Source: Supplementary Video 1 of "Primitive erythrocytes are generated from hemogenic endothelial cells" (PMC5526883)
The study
The authors made a transgenic mouse embryonic stem (ES) cell line in which eGFP is driven by the regulatory sequences of the embryonic βH1 globin gene, as a reporter for primitive erythroid (early embryonic red blood) cells. They use it to study the cellular origin of these cells in culture and in embryos.

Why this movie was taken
To follow the reporter in living cultures, alongside flow cytometry. ES cells were differentiated as embryoid bodies. Day 3.25 cells were sorted for the mesodermal marker FLK1, to enrich for blast colony forming cells (the culture equivalent of the hemangioblast), and cultured in blast differentiation medium. Single panel: bright field (grey) with βH1-eGFP fluorescence (green) overlaid; the printed label reads "Blast colony development". Images were taken every 30 min. No clock or scale bar is seen in the frames supplied, and the exact start and end times are not stated. The file has 271 frames, only about 80 distinct, so many repeat.

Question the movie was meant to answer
Do βH1-eGFP positive cells appear during blast colony differentiation, and if so when, where, and what happens to them afterwards?

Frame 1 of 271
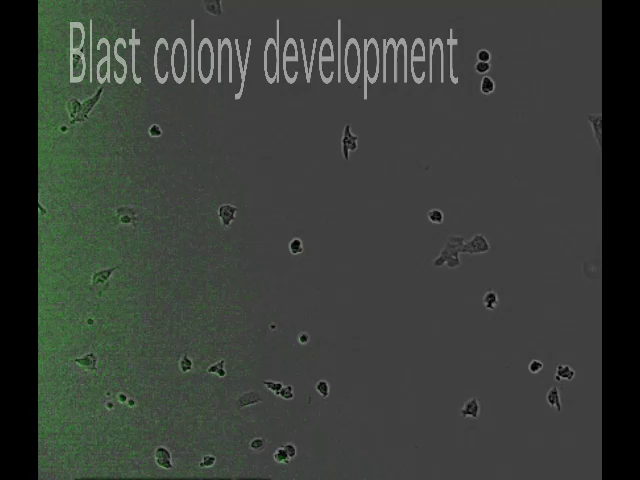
These are FLK1-sorted mesoderm cells, newly settled as scattered singles and small groups, and none yet shows convincing βH1-eGFP. FLK1 is the VEGF receptor VEGFR2, and sorting for it enriches blast colony forming cells, which can yield both endothelium and blood. In other blast cultures, such a precursor typically divides into a tight adherent cluster with hemogenic endothelial character; some of its cells then round up, loosen and become blood progenitors, while others stay attached as endothelial or smooth muscle-like cells.

The reporter marks a later step. βH1 globin is switched on in primitive erythroid cells, the first red cells of the yolk sac, so eGFP should appear only once a cell activates that programme, with some delay while the protein accumulates and matures. The movie can therefore test whether these cells arise inside adherent clusters or from already round cells, and whether they then divide, detach or disperse.

At present the cells differ in adhesion: some are flattened with pointed protrusions, others compact and round, probably still attaching, dividing or dying, which one frame cannot separate. No colony has formed. The diffuse glow along one side covers empty substrate as well as cells, so it is background rather than globin expression.

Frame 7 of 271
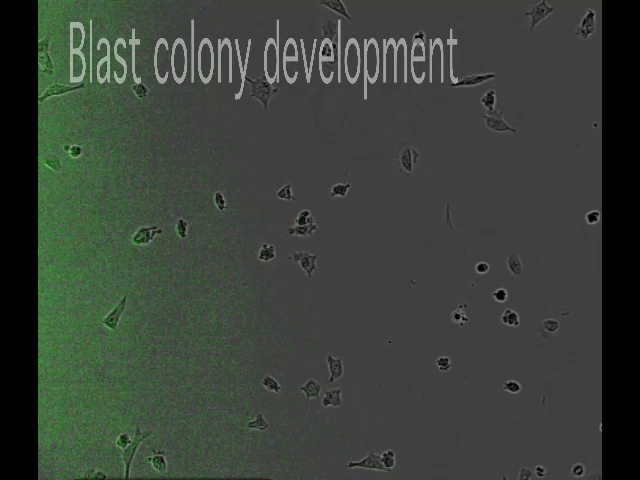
The FLK1-sorted mesoderm cells in this view are in an adhesive, probably migratory phase that precedes colony formation. Several are drawn out into spindles or triangles with tapered ends, as expected of cells gripping the substrate through integrins and extending actin-driven protrusions. Blast medium usually contains VEGF, which signals through FLK1 and promotes survival and movement, so it may be driving this.

Almost no cell can be matched to its earlier position, and neither can the round, apparently inert bodies. Crawling within one 30-min step would not displace those, so the view has probably changed to another patch of the culture. The cells may therefore be different ones, and speed, division, shape change and the slightly higher cell number cannot be read from this interval; close pairs could be sisters or chance contacts. A few cells have knobbly or fragmented outlines, suggesting blebbing, and some of these are probably dying after sorting.

No tight cluster has formed, and no cell stands out above the diffuse background as βH1-eGFP positive, so there is still no evidence of primitive erythroid commitment.

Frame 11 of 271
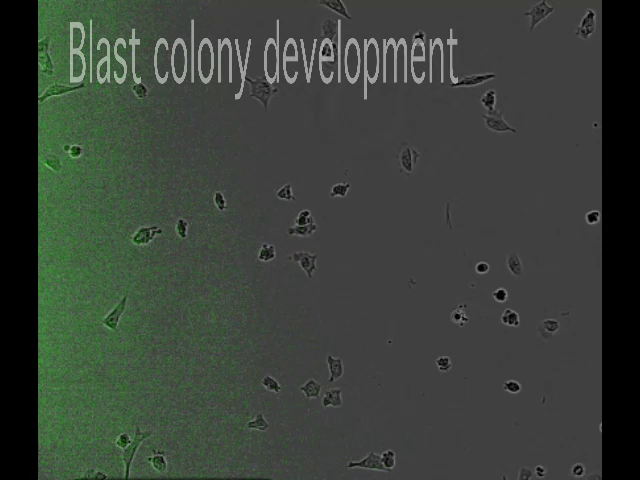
The FLK1-sorted cells show no visible change: every cell keeps the same place and outline, down to the blebs on the knobbly cells and the tips of the spindle-shaped ones. Living cells would normally reshape their blebs and protrusions within minutes, so this is almost certainly the same time point repeated, not a pause in migration.

The interval therefore cannot show whether the spread cells are crawling, whether the close pairs are sisters, or whether the fragmented cells are dying. The culture remains at the scattered, adherent mesoderm stage, with no tight cluster and no cell standing out from the diffuse background as βH1-eGFP positive.

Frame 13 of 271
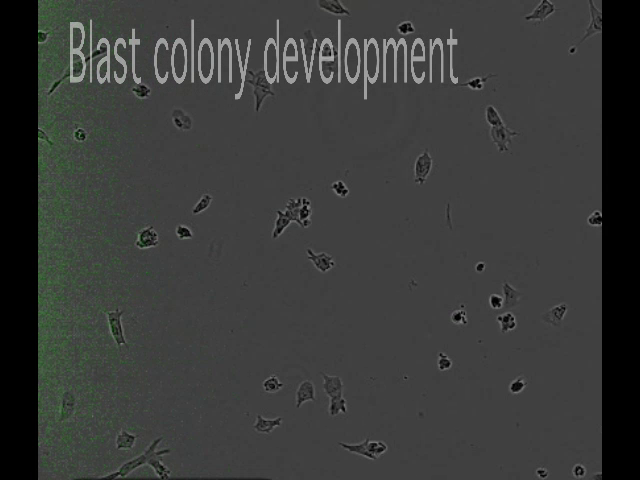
The FLK1-sorted mesoderm cells are crawling and remodelling their adhesions. A thin sliver and a speck of debris lying among them have not moved, so the field held still and these displacements are real. Most cells can now be matched, shifting by up to about a cell length, probably within one 30-min step. Continual actin protrusion and turnover of substrate contacts would explain this: one triangular cell has become a bar with splayed ends, while a smooth spindle has shrunk to a knobbly body with thin processes.

Some movement brings cells together. A neighbour appears to have joined the central pair, and a flattened cell now lies against a round one. Such groups need not be clonal, since they can form by encounter as well as division. One fragmented cell stays put with its blebs around it, consistent with dying.

The diffuse glow has shrunk over cells and bare substrate alike, so it reports no loss of βH1-eGFP. No cell is convincingly positive.

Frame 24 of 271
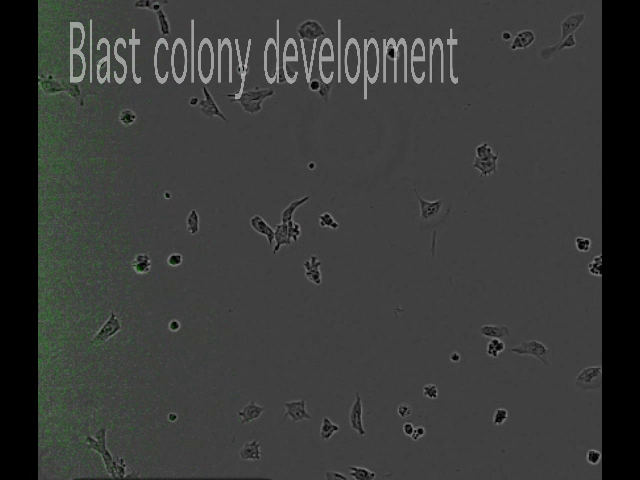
The firmly attached FLK1-sorted cells keep remodelling, while the loosely held round ones have been redistributed. The sliver and debris have shifted together, so the whole field moved. Relative to them, most spread cells stay within about a cell length of their earlier place. One has become a triangle with a long process, and the central group has opened out into elongated cells still in contact, suggesting continued actin-driven spreading rather than compaction into a colony.

Several small, dark round bodies now lie on formerly bare substrate, while some earlier round cells are missing from their expected places. Because they appear together and alone, drifting and settling of poorly attached or dying cells, perhaps when the dish was disturbed, fits better than division or budding from a colony.

A few round or knobbly cells look faintly fluorescent, but mainly near the background glow. Stray light or autofluorescence of dying cells could explain that, so βH1-eGFP expression remains unproven.

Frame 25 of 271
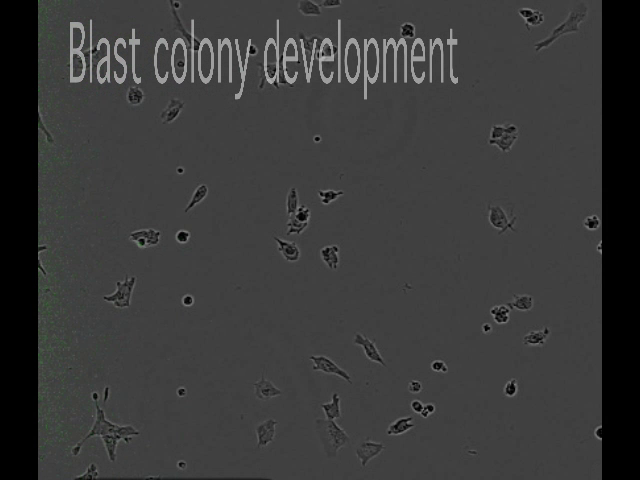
The attached FLK1-sorted cells are still crawling and respreading, while most of the small round bodies stay put. Corrected for the field shift shown by the debris, those round bodies barely move, so most have settled and stick enough to stay. Their inertness fits dying or poorly adherent cells, though it does not prove death.

Contacts between the mobile cells look temporary. One cell in the central group now lies apart with a trailing process, which argues against steady compaction into a colony. The cell beside the thin sliver has probably travelled more than two cell lengths; the sliver is gone from its old place, perhaps dragged along.

Rough outlines do not always mean dying: one knobbly cell has flattened beside or beneath a round body, so its blebbing may have been part of spreading.

Faint signal in the round bodies fades along with the background, suggesting stray light. A small spot persists in that round body, but is too weak to show βH1-eGFP expression.

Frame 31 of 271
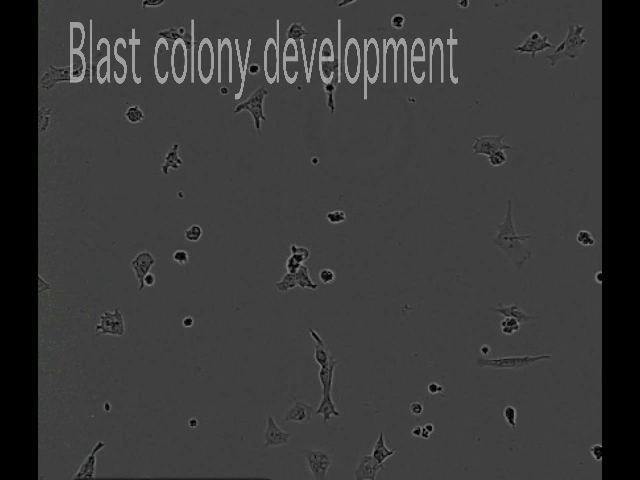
The FLK1-sorted cells are still mainly motile, but they now divide more clearly into stretched cells and cells that have pulled in. Measured against the settled round bodies, which mostly hold their places, the two spindle cells low in the field and probably a neighbour have lined up end to end. Another cell has become one long spindle, and the cell lying with the sliver has spread very thin. Matrix adhesion and contractile tension would explain these forms. They suit endothelial or mesenchymal-like cells but do not prove that fate.

Meanwhile the teardrop cell and two knobbly cells have rounded up, which could precede division, detachment or death. The central cells are again in contact, yet the compact group in the upper field has loosened into a flat cell beside a round one, so no lasting colony is forming.

The faint spot in the round body is gone as the background fades, which weakens the case for βH1-eGFP there.

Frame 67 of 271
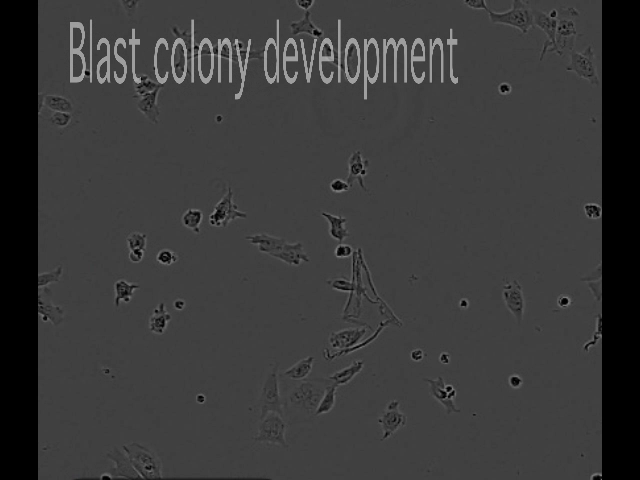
The FLK1-sorted mesoderm cells are now forming small, loose adherent groups while still crawling and exchanging neighbours. Low in the field, the end-to-end cells shortened and repeatedly parted and rejoined, and about six now lie together, one spread extremely thin. Another loose group has gathered in the upper corner. Cell-cell adhesion, perhaps cadherin-based, may be lengthening these contacts, but both migration and division could supply cells.

In the central group, one cell became a large, smooth sphere, as a mitotic cell would. A flat pair later lay nearby; these may be its daughters, but the division itself is not seen. Several knobbly cells respread into spindles or branched forms before pulling in again, so rounding here is often reversible. Many small round bodies stayed inert throughout.

The long, straight-edged structure is not an endothelial network: it arrived from the side and drifted inward almost unchanged, as loose debris would.

No compact colony exists, and with the background glow gone, no cell shows βH1-eGFP.

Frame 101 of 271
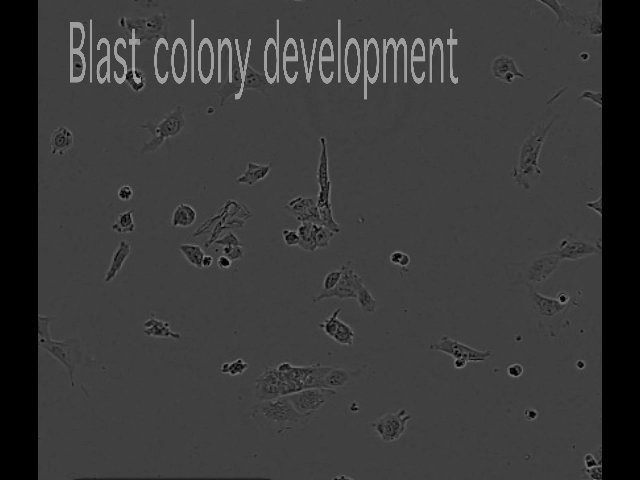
The FLK1-sorted cells are now holding together more, though their groups still tighten and relax rather than settling into a blast colony. Low in the field, several cells rounded up on and around the very thin cell, packed against one another, then flattened again into a contiguous patch. The central pair gathered neighbours into a knot of about six, now looser, with one cell stretched into a long spindle. Cell-cell adhesion and actomyosin contraction opposed by spreading would produce this cycle, and such a group could be an early colony precursor, but neither lasting compaction nor release of round cells has followed.

Proliferation is better supported: beside the lower patch a cell became a large smooth sphere, and two flattened cells then occupied that place, probably its daughters. Recruitment by crawling also continues, so the groups need not be clonal.

The long straight-edged structure drifted out of the field, confirming loose debris. No cell shows βH1-eGFP, so primitive erythroid commitment is still undetected.

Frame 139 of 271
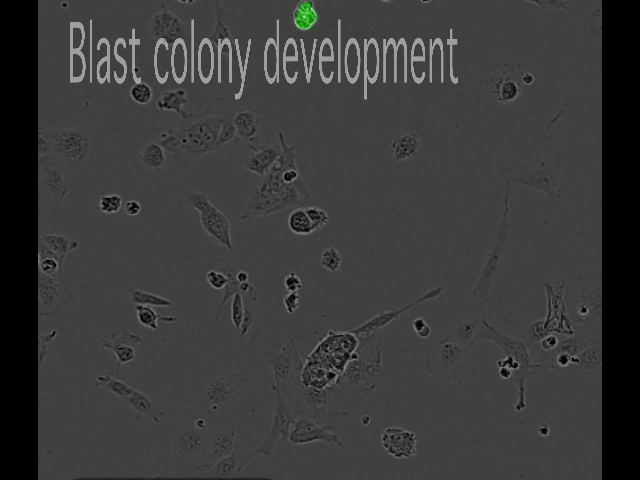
The culture has reached two milestones, but in different cells. In the lower group, the flat patch has become a compact colony, the first compaction here that lasts. A neighbouring knobbly cell or pair crawled up and joined its edge; the patch then thickened, gained a smooth border and resolved into tightly packed round cells, with very thin cells spread around it. Stronger cell-cell adhesion and cortical tension probably drive this, as in hemogenic clusters. The visible recruitment means this colony need not be clonal. It shows no βH1-eGFP.

The first convincing βH1-eGFP appears instead in a compact round cell or tiny cluster at the upper edge. Its position matches a rounded, dark body that had stayed almost still for hours and was last seen dark at frames 91 to 96. By frame 103, about 8.5 h into the series, part of it was positive, so the programme switched on in already rounded cells within about an hour. It is now a tight, lobed positive cluster. Dying-looking round bodies stay dark, which argues against autofluorescence.

One view (frames 127 to 132) shows unmatched cells, probably another area; there too the reporter marks single round cells, some touching spindle-shaped negative ones.

The central group has also tightened, leaving two smooth round cells pressed together, still reporter-negative.

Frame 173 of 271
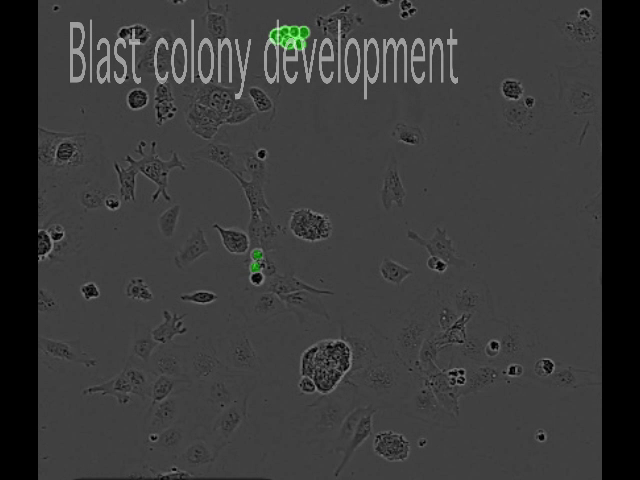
Primitive erythroid commitment is now visible as it begins. In a small group near the central knot, a compact round cell that had been reporter-negative beside knobbly neighbours switched on βH1-eGFP. One 30-min step later, two smaller, touching, similarly bright cells took its place, while an adjoining round cell stayed dark; division soon after onset explains this better than a second cell switching on. Globin transcription must precede the signal, because eGFP needs time to mature. The reporter again appears in an already round cell, outside any large compact colony, although its earlier ancestry is uncertain.

The positive cluster at the upper edge went from about four larger cells to about eight smaller ones in roughly an hour. The area per cell fell by about 40%, close to what halving a sphere's volume predicts, so nearly synchronous division is much likelier than mere unstacking. The daughters stay in contact.

The lower colony has compacted further, with one round cell at its margin, and the central knot has enlarged. Both remain βH1-eGFP negative, so compaction alone does not mean primitive erythroid fate. Thin, flat cells around them are more numerous, perhaps endothelial or smooth muscle-like.

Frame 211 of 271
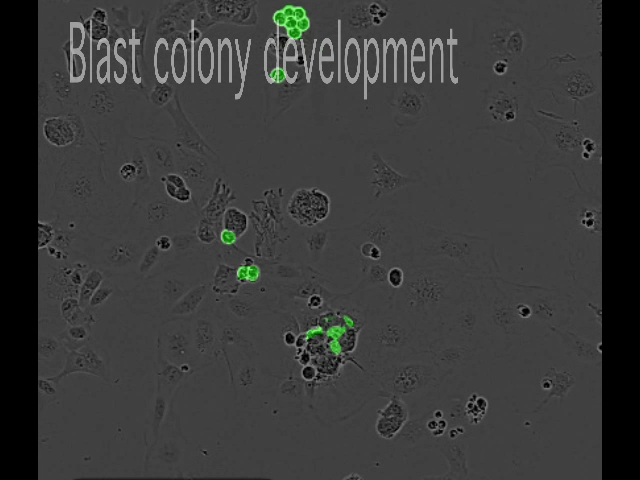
The primitive erythroid programme has now switched on inside the lower compact colony, which was reporter-negative before. βH1-eGFP began in one spot within the still-tight colony, spread to several separate patches, and most neighbours stayed dark. Activation is therefore mosaic, though division could enlarge a patch. Meanwhile the colony broke up into lobes and round cells, most of them negative at its margin, suggesting weakening cell-cell adhesion; these may be other blood progenitors or dying cells. Its earlier darkness thus reflected stage, not an absence of erythroid potential.

In the small group, the adjoining dark round cell became faintly and then clearly positive, so separate cells of one group switch on at different times. One positive cell briefly stretched into a spindle and rounded again, so it can still be adherent, as expected after a hemogenic endothelial origin, without proving it. One has now left the group and lies against a compact reporter-negative body beside the central knot. The upper cluster, which held about eight cells, now shows about seven with a single positive cell below it, so one has probably left: early dispersal without clear further proliferation. The central knot remains compact and negative.

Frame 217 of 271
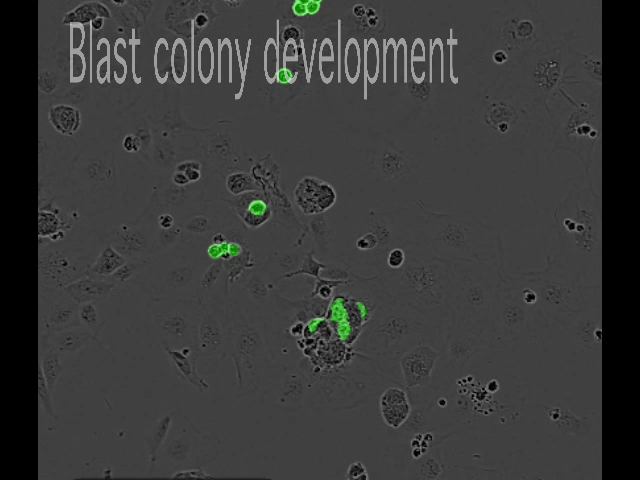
The βH1-eGFP positive cells are becoming more mobile outside the colony, while those within it remain held in place. Allowing for a small field shift, the small positive group moved by two to three of its own cell widths in one 30-min step and now shows three round cells instead of two. The third is the smallest and lies between the others, where a small positive piece was already seen before they packed together, so a partly hidden cell coming into view is likelier than division. The separate positive cell has probably stayed with its dark, flatter neighbour and now partly overlaps it. It looks larger, as before mitosis, although no division is seen.

The lower colony keeps its mosaic: the upper positive patch has broadened, perhaps through cell rearrangement or further switching on, while dark neighbours persist. Its lower round marginal cell is no longer there, consistent with detachment. Thin, branched reporter-negative cells have spread beside it.

Elsewhere, a clustered dark body has broken into scattered fragments, strong evidence of death. The upper cluster is only cut off by the field edge, not lost; its single cell remains apart.

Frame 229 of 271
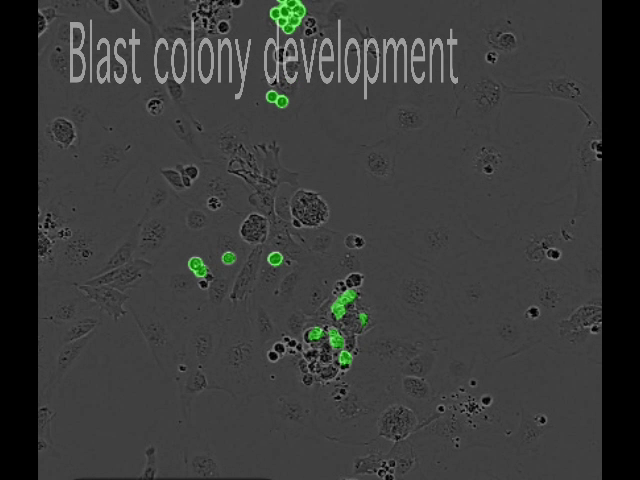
The βH1-eGFP positive cells are now becoming free, round cells, and at least one has very probably divided. The single cell below the upper cluster stayed single and round, then was replaced within about one imaging step by two touching, smaller, similarly bright cells. This fits mitosis of an already committed primitive erythroid cell better than separate activation. In embryos too, primitive erythroblasts keep dividing after starting globin expression.

Detachment is clear elsewhere. The positive cell overlapping its dark, flat neighbour moved to that cell's edge, then off it, without dividing, so its earlier enlargement was not a sign of imminent mitosis. The neighbour has since rounded up and stays negative. In the small group, one cell left the other two and moved steadily away. Falling adhesion is the likely cause, with crawling or passive drift carrying them.

In the lower colony, the large positive patch has split, and a positive cell now sits at the colony margin, either displaced or newly activated. Small dark round bodies are gathering there, many perhaps dying. The central knot remains compact and negative.

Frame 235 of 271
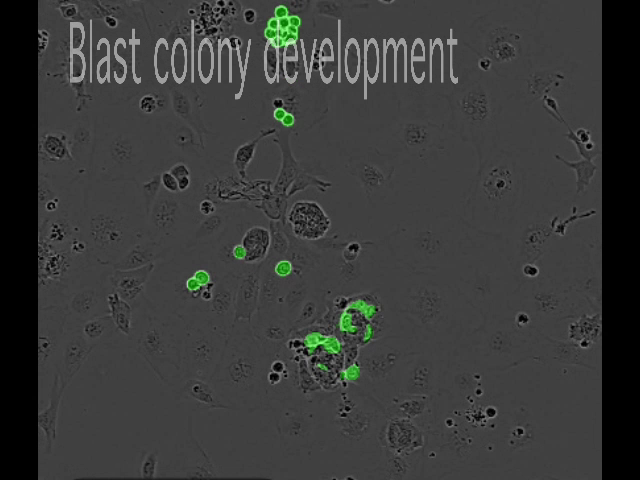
The lower colony is tightening again rather than simply shedding cells. Its loose dark round cells have drawn together into two smoother-edged lobes, with βH1-eGFP positive cells bent into arcs around mostly negative cores. This suggests that cell-cell adhesion and contraction are still active, so the earlier break-up was at least partly reversible. A thin new positive patch lies within the lower core, and the upper arc is longer. New switching on or cell rearrangement could explain both, and the mosaic persists.

Outside the colony, the cell that had left the small group moved against the field shift and now touches a large, compact, reporter-negative body. This is contact by a migrant, not globin activation within that body. The other two cells stay beside their dark debris. The upper pair remains together, as expected of recently divided sisters. The upper cluster is fully in view again and shows ten or eleven cells, against about seven when last seen whole at frame 211, so its members have probably divided too.

Reporter-negative cells near the still-dark central knot have stretched into spindles and branched forms, so adherent, possibly endothelial or smooth muscle-like cells persist beside the round erythroid ones.

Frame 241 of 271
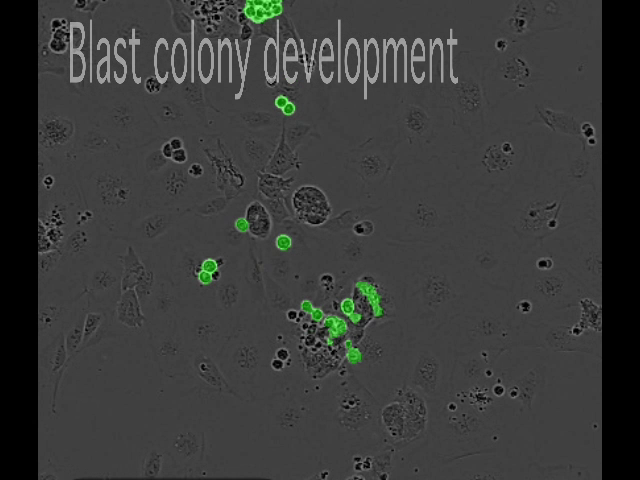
The lower colony is loosening again, and some of its βH1-eGFP positive cells are now leaving the packed mass as round cells. The positive arc over the lower lobe has given way to two touching round cells at its outer edge and a separate lobed clump, while the lobe's core looks flatter and littered with small dark round bodies. Beside the upper lobe, a positive cell has become smooth and round at the margin, although the opposite arc is still stretched around a negative core. Falling adhesion plus contraction probably pushes cells outward; division could also have produced the touching pair. The tightening I noted last time was therefore brief, at least in the lower lobe.

Allowing for the field shift, the upper cluster moved sideways as a unit, so its cells still cohere but grip the substrate weakly. The migrant moved together with the negative body it touches, suggesting real adhesion. That body and the central knot have smoother borders but stay reporter-negative.

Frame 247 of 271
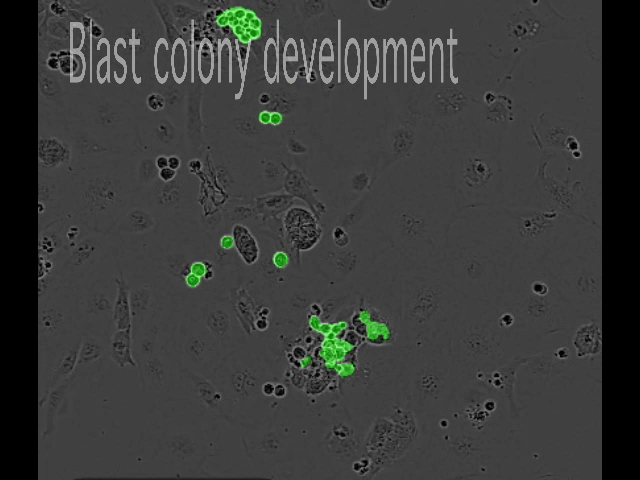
The lower colony is reorganising into a more continuous mass of βH1-eGFP positive cells rather than steadily shedding them. The two touching positive cells at its outer edge last time are probably now part of a chain of small round cells joined to an enlarged central clump, so my reading that cells were leaving was premature, at least for that pair. Rearrangement through persistent cell-cell contact could bridge the patches, but new activation or division could also add cells, and a separate positive patch now lies among the dark bodies of the lower lobe. The upper lobe's arc has gathered into a thick clump, leaving dark round neighbours exposed, so the mosaic persists.

Outside the colony, the sister pair has rotated but stays together, and the migrant still touches its elongated negative body. None of these free cells has visibly divided. The central knot stays reporter-negative but now shows clefts between packed cells, with flat cells stretched against its border, probably an adherent stromal or endothelial-like layer.

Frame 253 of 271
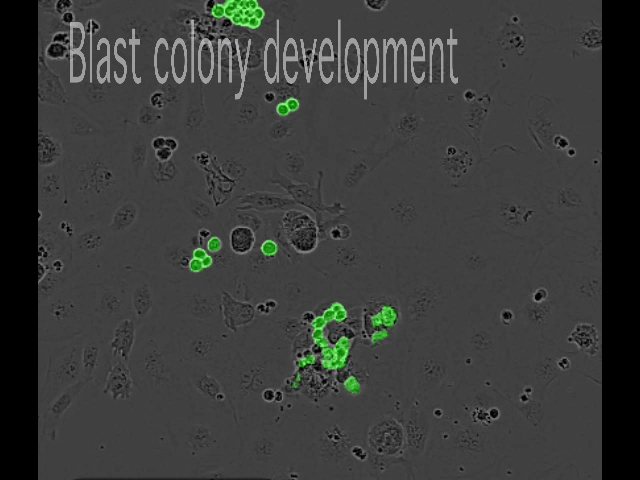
A free βH1-eGFP positive cell in the small group has very probably divided, another sign that committed primitive erythroid cells still proliferate. Two round cells became a tight trio in one 30-min step, with two smaller, similarly bright members where one larger cell had been. The former migrant is still accounted for separately: it has left the negative body and now lies near this trio. That contact was therefore temporary, weaker than the adhesion I inferred earlier. The sister pair has turned and drifted but stays joined.

In the lower colony, positive cells have rearranged into an open ring of round cells around a negative core. The clump on its outer edge is now separate, and the upper lobe's clump has split. Loosening contacts could explain this; the small positive slivers may be partly hidden cells or fragments.

The body the migrant left has rounded up and a flat patch near the bottom has compacted, yet both stay reporter-negative, as does the central knot, whose flat neighbours have branched.

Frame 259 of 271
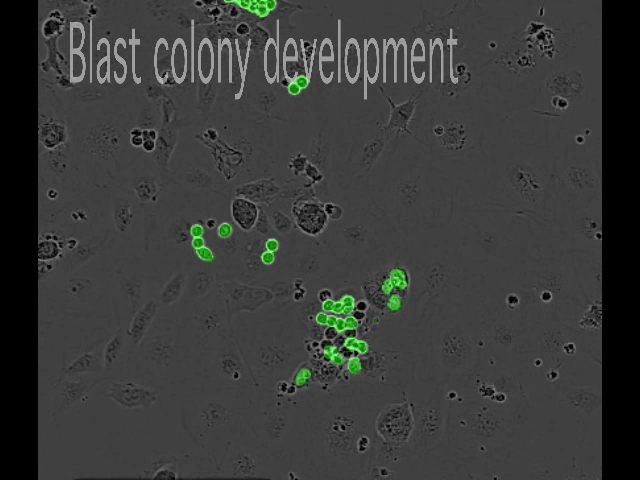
Another free βH1-eGFP positive cell has very probably divided: the large single cell between the central knot and its compact negative neighbour has given way to two smaller, similarly bright touching cells. This strengthens the case that primitive erythroid cells keep proliferating after switching on globin. In the nearby trio, the cells have opened into a row and one has stretched into a lemon shape, so some still grip the substrate. The upper sister pair stays joined.

In the lower colony, the positive ring has broken into short rows of distinct round cells, and its flat negative core has given way to dark round cells. Adhesion is probably loosening while the cells round up, although they remain in contact. A smooth positive cell or pair now sits at the lower margin near the earlier slivers, favouring partly hidden or newly activated cells there over fragments. Another has rounded up below the upper lobe's clump. The central knot is smoother but stays reporter-negative.

